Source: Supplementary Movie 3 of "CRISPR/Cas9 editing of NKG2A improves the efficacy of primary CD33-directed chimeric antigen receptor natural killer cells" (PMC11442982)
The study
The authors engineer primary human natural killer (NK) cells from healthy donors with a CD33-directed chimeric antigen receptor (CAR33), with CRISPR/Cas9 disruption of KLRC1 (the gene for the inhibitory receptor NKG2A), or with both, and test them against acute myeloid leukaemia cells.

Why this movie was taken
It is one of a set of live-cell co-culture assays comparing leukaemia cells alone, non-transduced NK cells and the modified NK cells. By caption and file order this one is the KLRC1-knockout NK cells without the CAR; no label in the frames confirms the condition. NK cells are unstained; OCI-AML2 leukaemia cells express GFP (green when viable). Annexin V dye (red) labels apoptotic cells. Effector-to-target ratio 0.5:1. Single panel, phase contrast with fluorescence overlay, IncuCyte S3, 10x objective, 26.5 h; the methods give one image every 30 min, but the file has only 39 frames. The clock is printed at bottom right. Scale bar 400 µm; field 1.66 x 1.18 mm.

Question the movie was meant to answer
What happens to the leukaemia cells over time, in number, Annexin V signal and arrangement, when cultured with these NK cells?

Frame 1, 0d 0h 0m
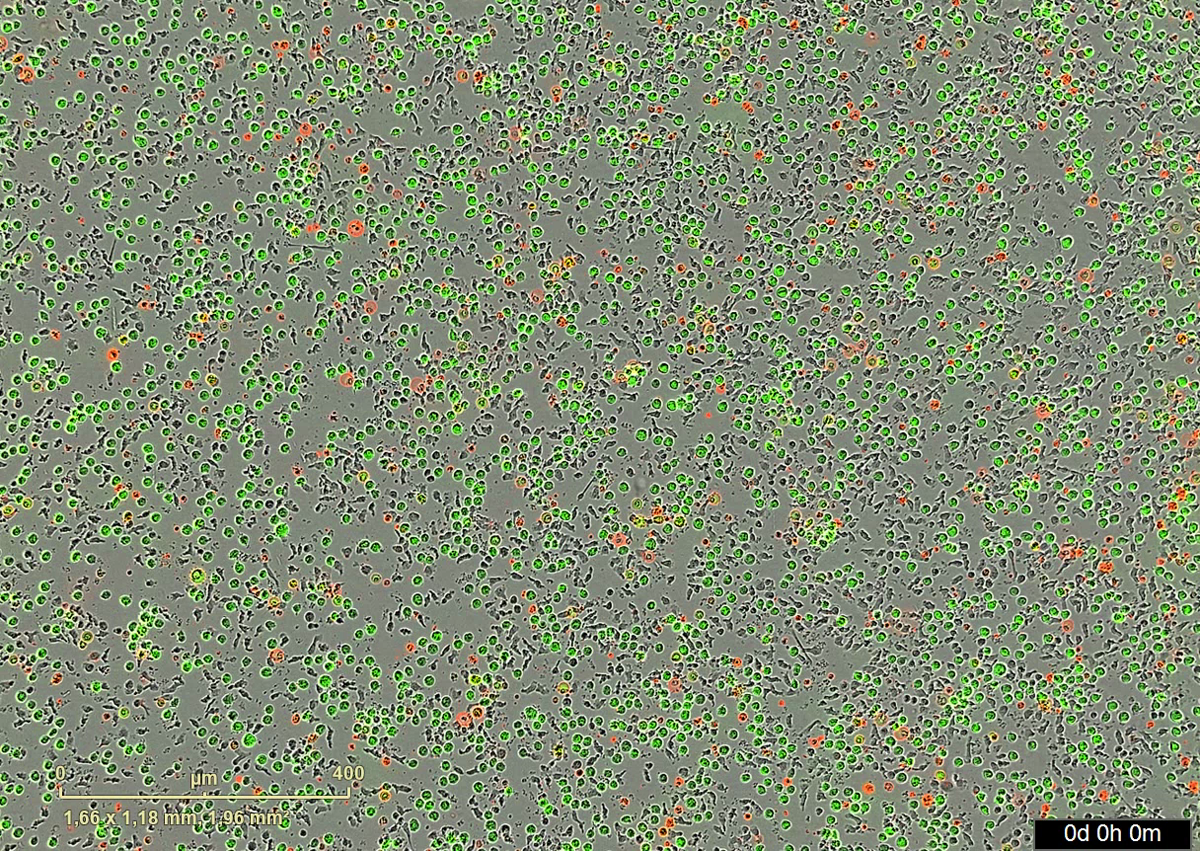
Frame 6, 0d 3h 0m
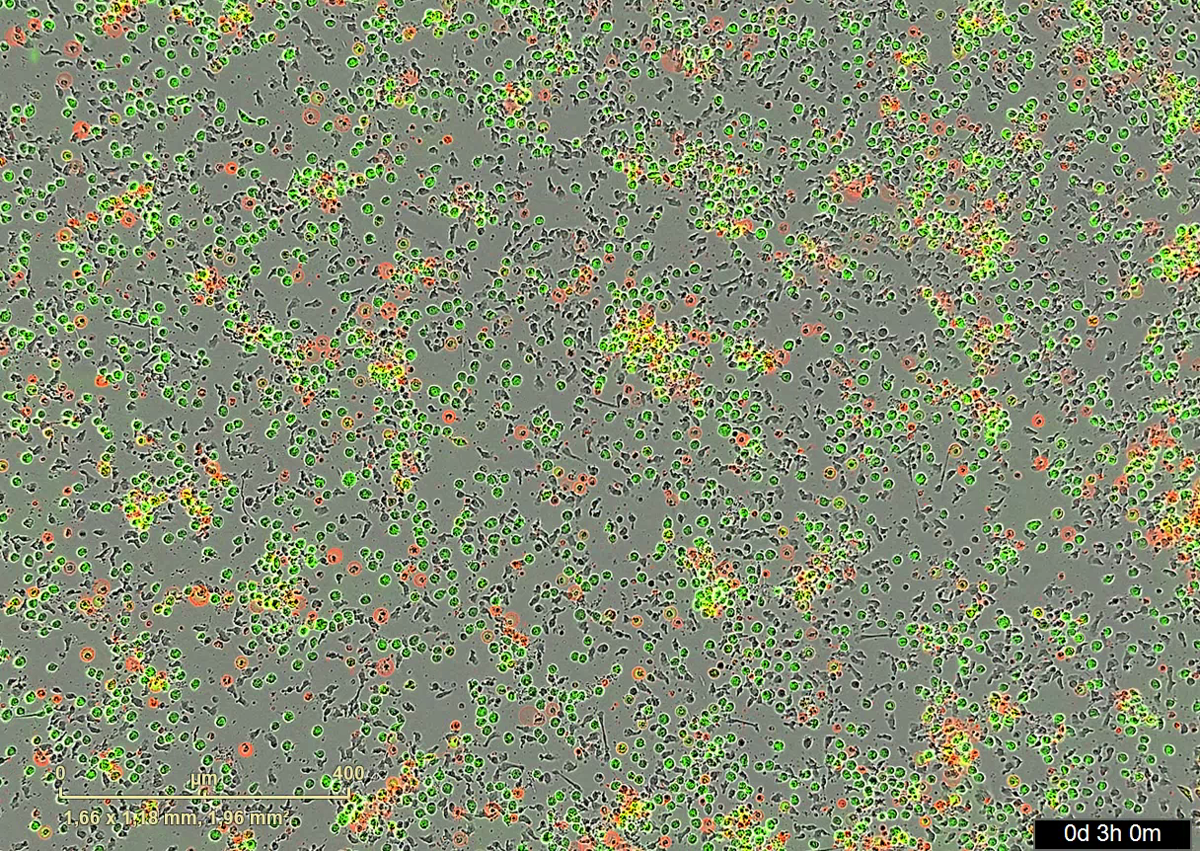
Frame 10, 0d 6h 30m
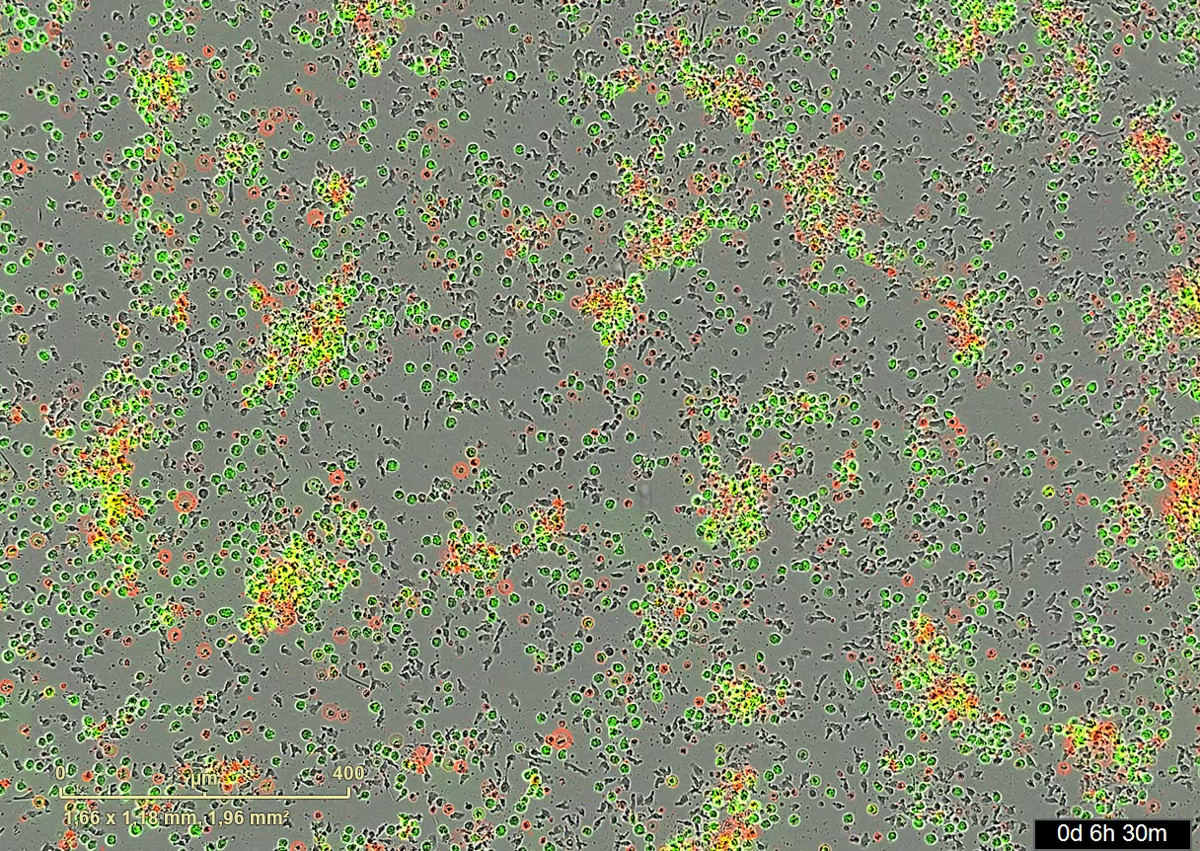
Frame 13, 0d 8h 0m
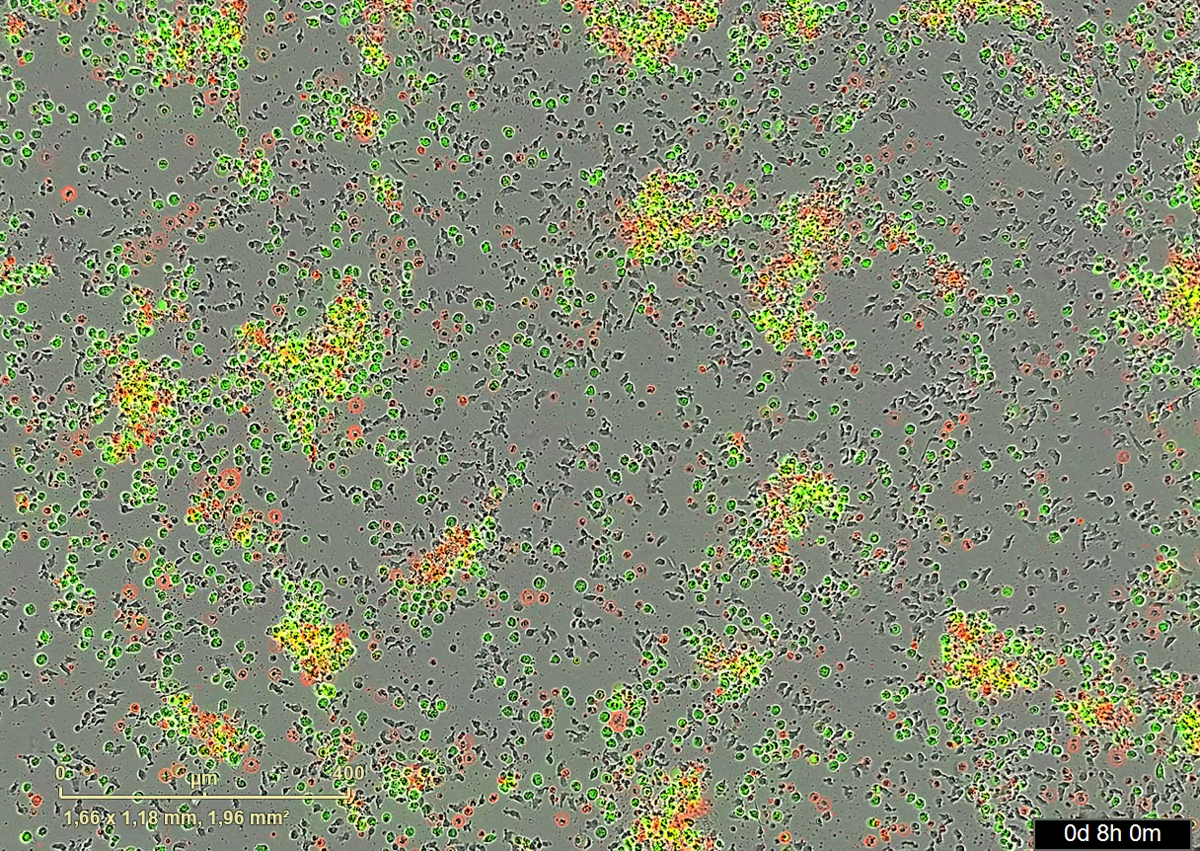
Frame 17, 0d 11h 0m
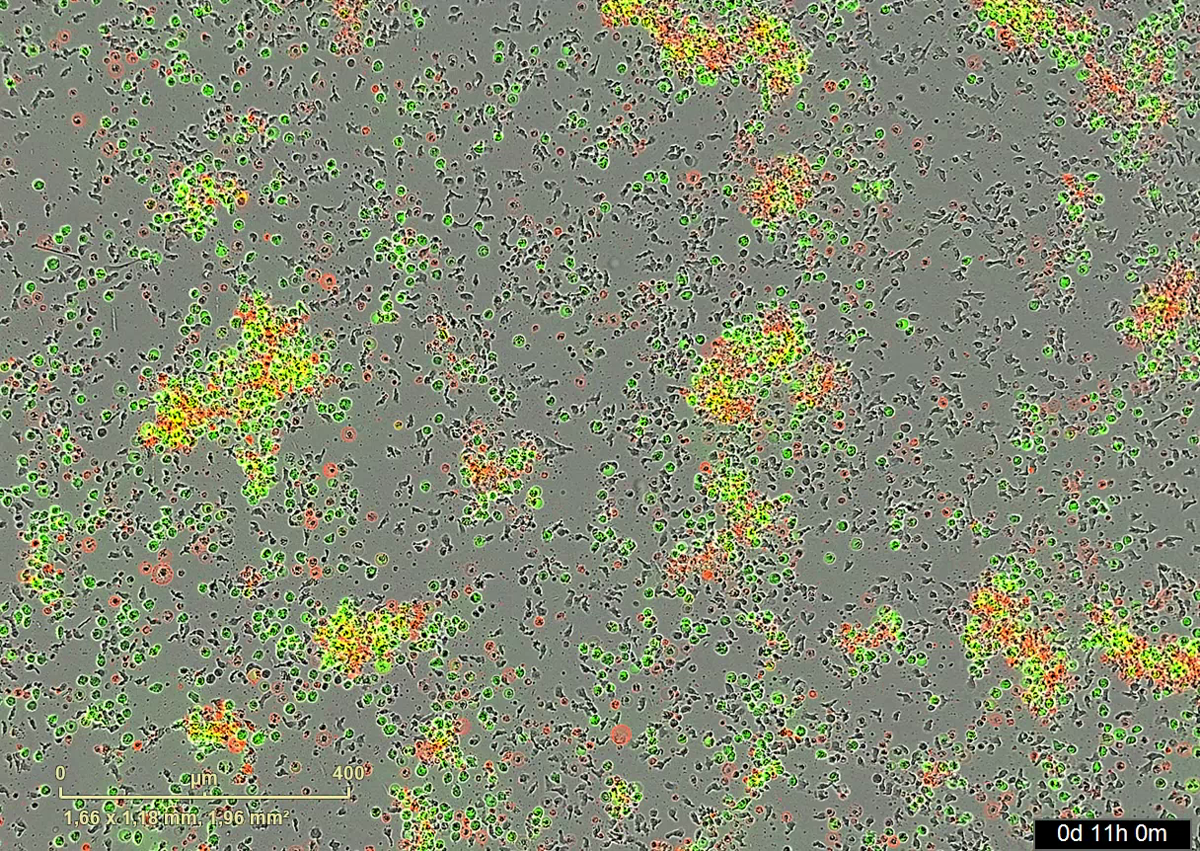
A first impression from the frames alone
The implied leukaemia removal rate is about five to six times that of unmodified NK cells, surprisingly large for loss of one inhibitory receptor. The notes' counts of free GFP-bright cells (about 1,870 to 250 in 26.5 h) give a net loss near 0.076 per hour. Leukaemia alone (2.9-fold growth) gives about +0.040 per hour, and non-transduced NK culture (1.7-fold) about +0.020. If surviving targets divide at the control rate, gross removal is about 0.12 per hour here and 0.02 with unmodified NK cells. Counts fall at a nearly constant fractional rate, with no obvious exhaustion or resistant plateau. NKG2A loss could do this if HLA-E is a dominant brake on this target. Other possibilities are a higher real NK dose, NK activation by editing and expansion, suppression of target division, cluster capture counted as loss, or a mistaken condition, since no label confirms it.

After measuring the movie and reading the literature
Edited NK cells' killing edge is partly dose
Leukaemia cells do disappear about five times faster with the edited NK cells than with unmodified ones in one pair of movies, but the edited well starts with about twice as many NK-like cells, the ratio is poorly constrained, and the paper already plots the effect.

What cannot be tested comes first. NK cells are unstained, each condition is one field of one well, and the movies hold no mock-edited NK cells, HLA-E-null targets or division dye. The cause of any difference is therefore inferred.

The first reader's arithmetic reproduces. With one detector, free GFP-positive cells fall from 876 to 122 per mm2 with KLRC1-knockout NK cells, rise 1.5-fold with non-transduced (NT) NK cells and 2.5-fold alone. Gross removal is 0.108 against 0.019 per hour, a ratio of 5.6. The ratio is soft: the within-field bootstrap range is 3.4-9.5, and the readout moves it from 5.6 to 9.6. Loss is not constant. It is fastest in the first 3 h, while cells gather into clusters, and slows after 20 h.

The wells do not look dose-matched. At 0.5 h, NK-like objects number 1,003 per mm2 in the knockout well, 597 in the NT well and 201 in the leukaemia-only blank. The blank-corrected ratio is 1.7-2.6 in 18 of 18 non-independent comparisons from these two wells. The edited well is also denser in the CAR pair, by 1.7, so this holds in 2 of 2 pairs.

If removal scales with NK number, which is an assumption, the knockout advantage over NT falls to 2.4-2.9, with bootstrap ranges spanning 1.6-6.8. Dose alone therefore does not explain it. In the CAR pair the same correction leaves 1.17 (1.0-1.4) to 20 h and 0.86 to 26.5 h. That speaks against a large general per-cell effect, or against the linear correction. Nor does density order the movies: CAR33 cells, near NT in density, remove targets over three times faster, presumably through the CAR.

The source paper already plots the result. Fig. 4b medians, read by eye, give about 3-fold. Fig. 4a gives about 3.7-fold in hazard at nominal 0.5:1, with donors spanning about 5-86% lysis. I cannot tell whether those wells share the imbalance.

Mechanism stays open. Sorted NKG2A-negative cells are no better than a half-edited bulk, but an independent HLA-E-controlled study saw the same ceiling and an NKG2C contribution. Another study found no significant gain within 6 h, compatible with the slow effect the source describes. I found mock controls for proliferation, none for killing.

Conclusion: a real difference between these wells, already published, whose '5-6 fold' size is unstable and partly reflects denser NK-like cells. What remains is a caution limited to four wells.

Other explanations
1. NKG2A loss alone gives 5-6 fold per cell: about 10%. For: PMC10478211 shows KLRC1 KO relieves HLA-E inhibition. Against: twofold density, pooled ratio about 3, small effect in the CAR pair.
2. NK dose alone: about 10%. For: twofold density in 2 of 2 pairs; after correction no clear edit effect in the CAR pair. Against: KLRC1ko/NT per-NK bootstrap lower bound 1.6; mean KLRC1ko lysis at 0.5:1 exceeds NT at 1:1 (52 vs 35%).
3. Non-specific effect of nucleofection/expansion as main cause: about 10%. For: no mock killing control in what I could read; sorted NKG2A- cells no better than about 50% NKG2A- bulk. Against: the same ceiling (43.5-60.2% NKG2A-) in an HLA-E-dependent system; mock and KO proliferate alike, which does not test killing.
4. Cluster capture as loss: real in the first 3 h, but free+in-cluster still falls 942 to 149/mm2. Rejected as main cause; 3D clusters are undercounted.
5. Suppressed target division: untested; would lower true killing in both NK wells.
6. Mistaken condition: <5%. Fig. 4c's KLRC1ko panel at 24.5 h has a bent central cluster resembling frame 35 (by eye).

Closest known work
Nearest: the source, PMC11442982 (opened in passages; figures above). Same assay and same ordering; lacks gross-rate subtraction and any NK density measurement. What is left as new is only the density caveat for these movies.
PMC10478211 (opened in passages): KLRC1 KO primary NK cells lyse HLA-E+ solid tumour lines better than WT at 24 h; 43.5-60.2% NKG2A- cells suffice for maximal reversal; NKG2C contributes. Same principle, other targets, with HLA-E-low comparison.
PMC10671270 (opened in passages): NKG2A KO expanded NK cells, only modest non-significant gain on U937 and Nalm-6, 6 h, 5:1, n = 3. Speaks against a large effect in general; shorter assay.
PMC6023990 (title/abstract opening only): NKG2A+ vs NKG2A- activated NK cells against myeloma.

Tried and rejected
First detector counted haze beside late clusters as cells in frame 39; replaced by local background subtraction. Threshold 16 to 24 left the free ratio at 5.6-5.7. Clock mismatch rejected: the four companion movies share one clock sequence; the main movie lacks only 22.5 and 23 h. Later NK counts not used as NK number, because dead GFP-negative targets enter the class (to 1,578/mm2). CAR33-KLRC1ko counts after 20 h rise 64 to 112/mm2 with visible haze, so its 20 h rate is preferred. First all-frame run gave no output. Dose correction as a full account was tested: it fails for KLRC1ko/NT (residual 2.4-2.9) and roughly succeeds for the CAR pair.

